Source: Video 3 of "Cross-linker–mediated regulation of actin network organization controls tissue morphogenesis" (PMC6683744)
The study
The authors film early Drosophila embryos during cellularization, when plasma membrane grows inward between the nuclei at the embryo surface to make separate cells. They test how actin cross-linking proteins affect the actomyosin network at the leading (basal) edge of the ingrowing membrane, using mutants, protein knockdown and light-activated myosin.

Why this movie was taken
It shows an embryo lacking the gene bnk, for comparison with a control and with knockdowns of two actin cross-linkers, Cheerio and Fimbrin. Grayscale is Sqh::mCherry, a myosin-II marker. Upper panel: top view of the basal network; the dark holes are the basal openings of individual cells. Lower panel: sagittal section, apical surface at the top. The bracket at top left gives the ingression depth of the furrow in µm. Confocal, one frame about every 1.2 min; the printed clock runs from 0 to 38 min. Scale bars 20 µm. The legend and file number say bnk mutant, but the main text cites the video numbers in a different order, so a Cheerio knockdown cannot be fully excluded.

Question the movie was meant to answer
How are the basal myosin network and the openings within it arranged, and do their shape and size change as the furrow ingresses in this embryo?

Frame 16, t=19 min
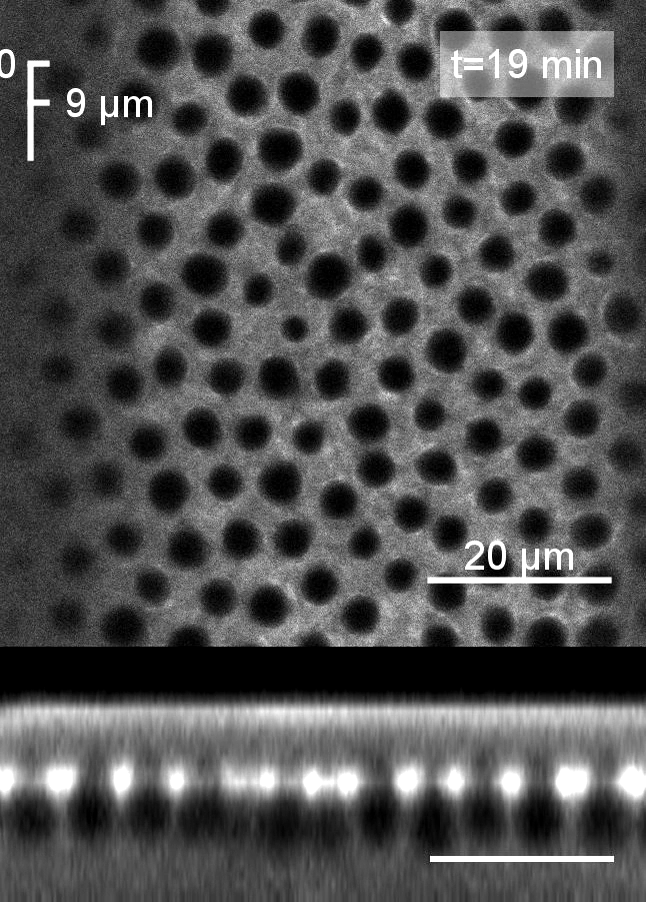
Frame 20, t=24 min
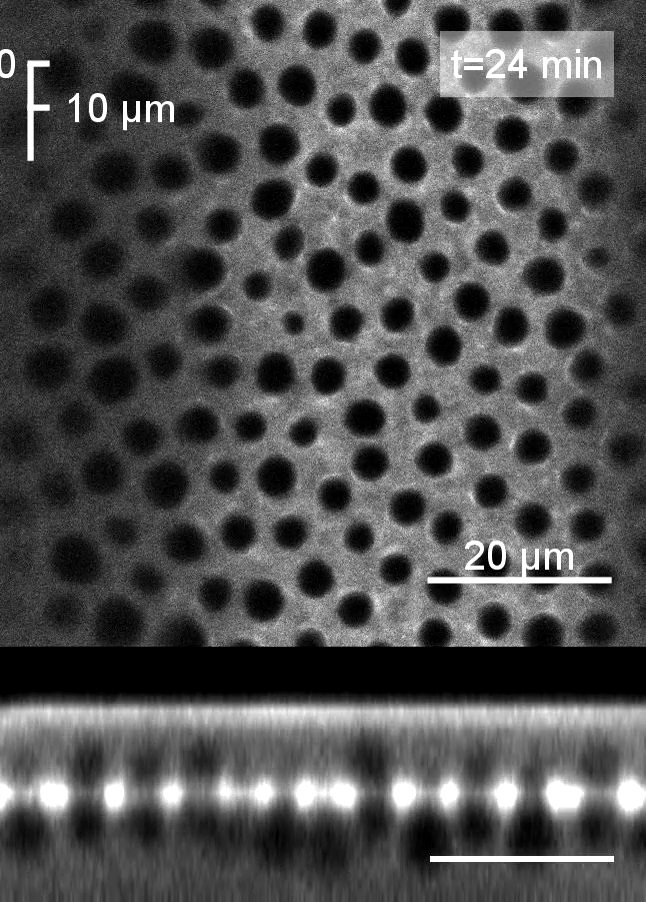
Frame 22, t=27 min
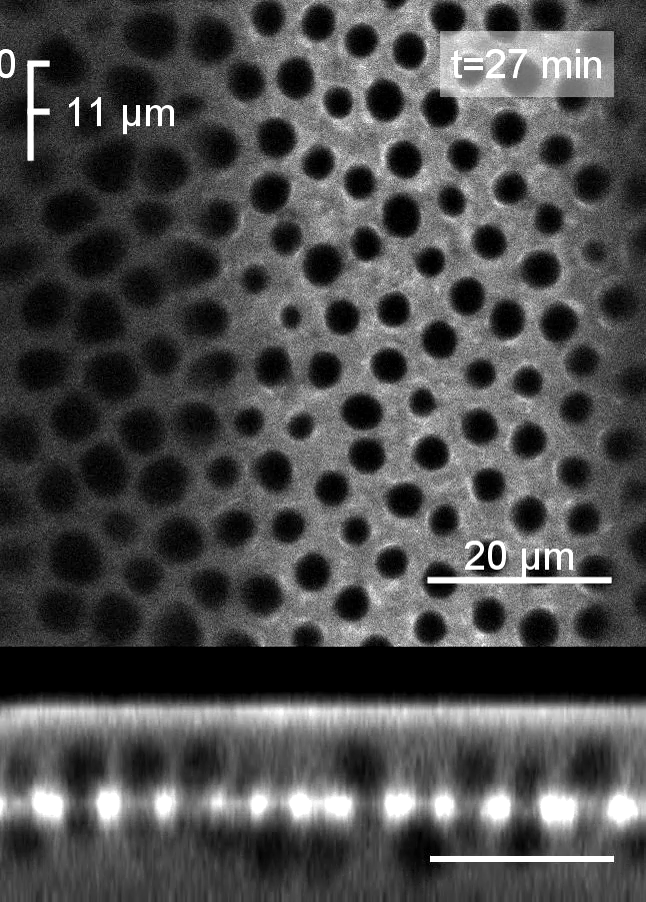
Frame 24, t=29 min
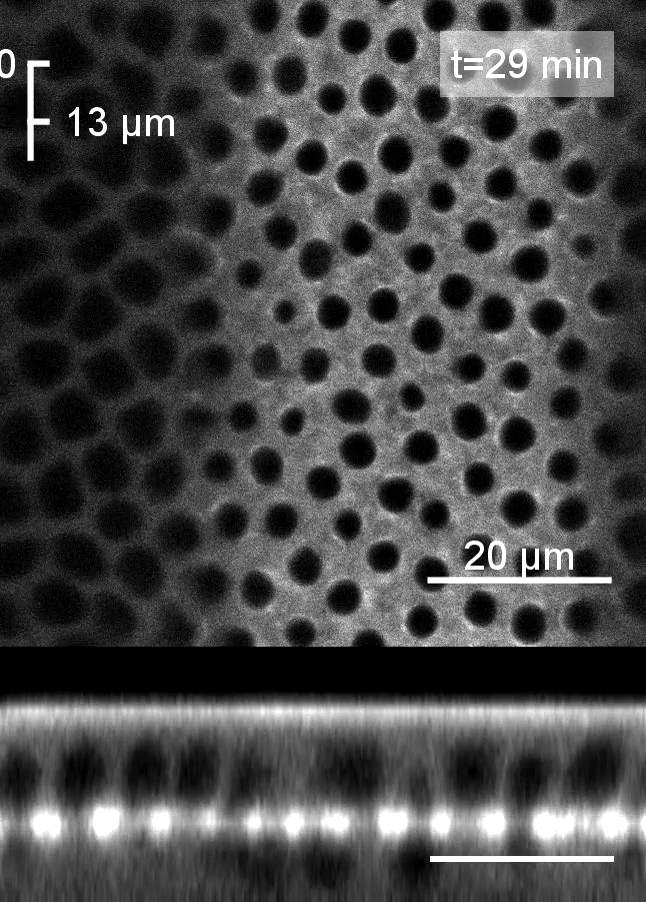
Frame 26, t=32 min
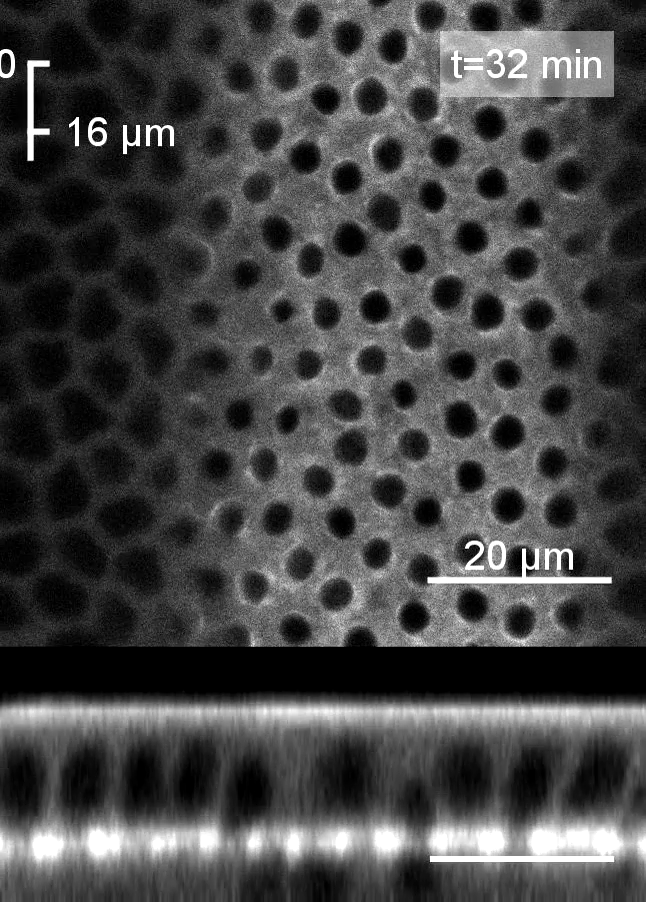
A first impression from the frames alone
Squeezed nuclei appear to pass apically through the contracted myosin layer. Seen: myosin-free lobes appear above the tips at about 22-24 min, then enlarge while many lower lobes fade, and become tall ovals above the tips by 32 min. Openings at tip level are only about 3.7 µm wide, narrower than the lobes. Inference: nuclei are extruded like an hourglass toward the apical side, by ring pressure, by furrows advancing over them, or by microtubule motors. The elongated shape afterwards could be normal nuclear lengthening or recovery from squeezing. The background does not mention this route. No nuclear label is present, so negative contrast carries the whole reading.

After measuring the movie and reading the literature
Most pinched nuclei end above tightening rings
In one mutant fly embryo, dark bodies that are very probably nuclei shift from below to above the tightening myosin rings at 8 of 10 positions in the filmed section, but normal embryos show the same shift through wider rings and the paper already reports the pinched nuclei.

What cannot be settled comes first. This movie has no nuclear label and no perturbation, so neither nuclear identity nor the driving force can be tested in it.

During cellularization, membrane grows down between surface nuclei behind a basal myosin network. Normally the rings tighten strongly only after the edge passes the nuclei; in bnk mutants they tighten early. The first reader saw dark bodies below the myosin give way to bodies above it and inferred extrusion through narrow openings.

The redistribution is real. Of about 10 bodies in the section I tracked 8, and 8 of 8 moved from at most 0.15 of their dark contrast above the tips in frame 8 to at least 0.81 in frame 26. The two left out still had lower bodies at frame 26, so the count is 8 of about 10 in one section of one embryo. The apical edge was fixed and columns changed at different times. Depths of 3.5 to 7.5 µm darkened after the tip had gone below them. Openings measured 3.7 to 3.2 µm in frames 18-26.

Some measurements go the other way. The 5.5 to 7.5 µm depth already had contrast 0.47 in frame 14; pooled contrast at 15.5 to 17.5 µm rose while lower bodies should fade; column 370 fell back for two frames; and the V2 control centre showed no apical recoil.

Nuclear identity rests on the paper. Figure 6E shows histone-labelled bnk nuclei with small lobes above the layer and large lobes below, and this video's legend names trapped, bottleneck-shaped nuclei.

The passage is ordinary. Four of five other movies show it clearly, including controls, and Cheerio knockdown shows it partly. In Video 7's control, coloured dark signal went from 6% to 99% above myosin in four frames. It is absent in the bnk plus Cheerio double mutant, whose furrow stalls above the nuclei. Graf mutants also have squeezed nuclei.

What is left is small: in this bnk section most pinched bodies finish above the rings, which I did not find stated in the passages read. Figure S1 H-K and Figure 5G, which also show bnk sections, were known only from their legends. Ring pressure, advancing furrows and microtubule motors remain untested causes. A histone or nuclear-envelope movie with myosin in several bnk embryos, with acute myosin inhibition during transit, would decide.

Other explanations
Static nuclei with a bright band sweeping past, about 12% as sole cause: for it, 5.5-7.5 µm already had contrast 0.47 in frame 14; against it, that depth and 3.5-5.5 µm darkened strongly after the tip had gone below them.
Myosin-poor cytoplasm or vesicles instead of nuclei, about 8%: against it, histone-positive lobes on both sides in Fig. 6E; not excluded in this movie, which has no nuclear label.
Section or focus drift, about 3%: apical edge constant in frames 16-27 and columns asynchronous.
On the cause, untested: ring pressure (active extrusion, about 20% as main drive), drag or flow from advancing furrows, or microtubule pulling. The transfer through wider openings in control (V2 diameter 4.65 µm in frame 17) shows strong pinching is not needed.

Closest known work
Nearest: PMC6683744 (source, opened in passages): same bottleneck-shaped nuclei in bnk and the same below-to-above sequence in control; left over is only that 8 of about 10 positions in this section finish the passage.
PMC8081525 (GRAF, opened in passages): Graf loss gives premature ring constriction and squeezed bottleneck nuclei by DNA stain in about half of embryos; different gene, fixed embryos, no apical passage in the passages read.
PMC12324375 (Sry-alpha preprint, opened in passages): wild-type nuclei move basally from the surface, with nuclei 'popping up' after Sry-alpha loss; about distance from the surface, not rings.
PMC4825652 (Drak, opened in passages): front passes nuclei before late ring closure; no squeezing in the passages read.
Schejter and Wieschaus 1993, Theurkauf 1994 and Reversi 2014, cited for bnk trapping, were not opened and may describe the outcome.

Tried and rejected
Opening segmentation in V2 failed before frame 17 (1-6 openings kept), so no early control diameters are claimed. Two classes of openings (nucleus-filled and empty) were looked for in frames 26-28; the histogram was not clearly bimodal, so trapped nuclei were not counted from the top view. The V2 centre of dark mass shows no apical recoil (9.4-9.8 µm in frames 10-16), which goes against a general apical jump; its apical surface is outside the image and tip detection jumps, so no bnk-versus-control difference is claimed. V7 automatic tip rows before frame 9, and V5 tips in its early half, are unreliable.

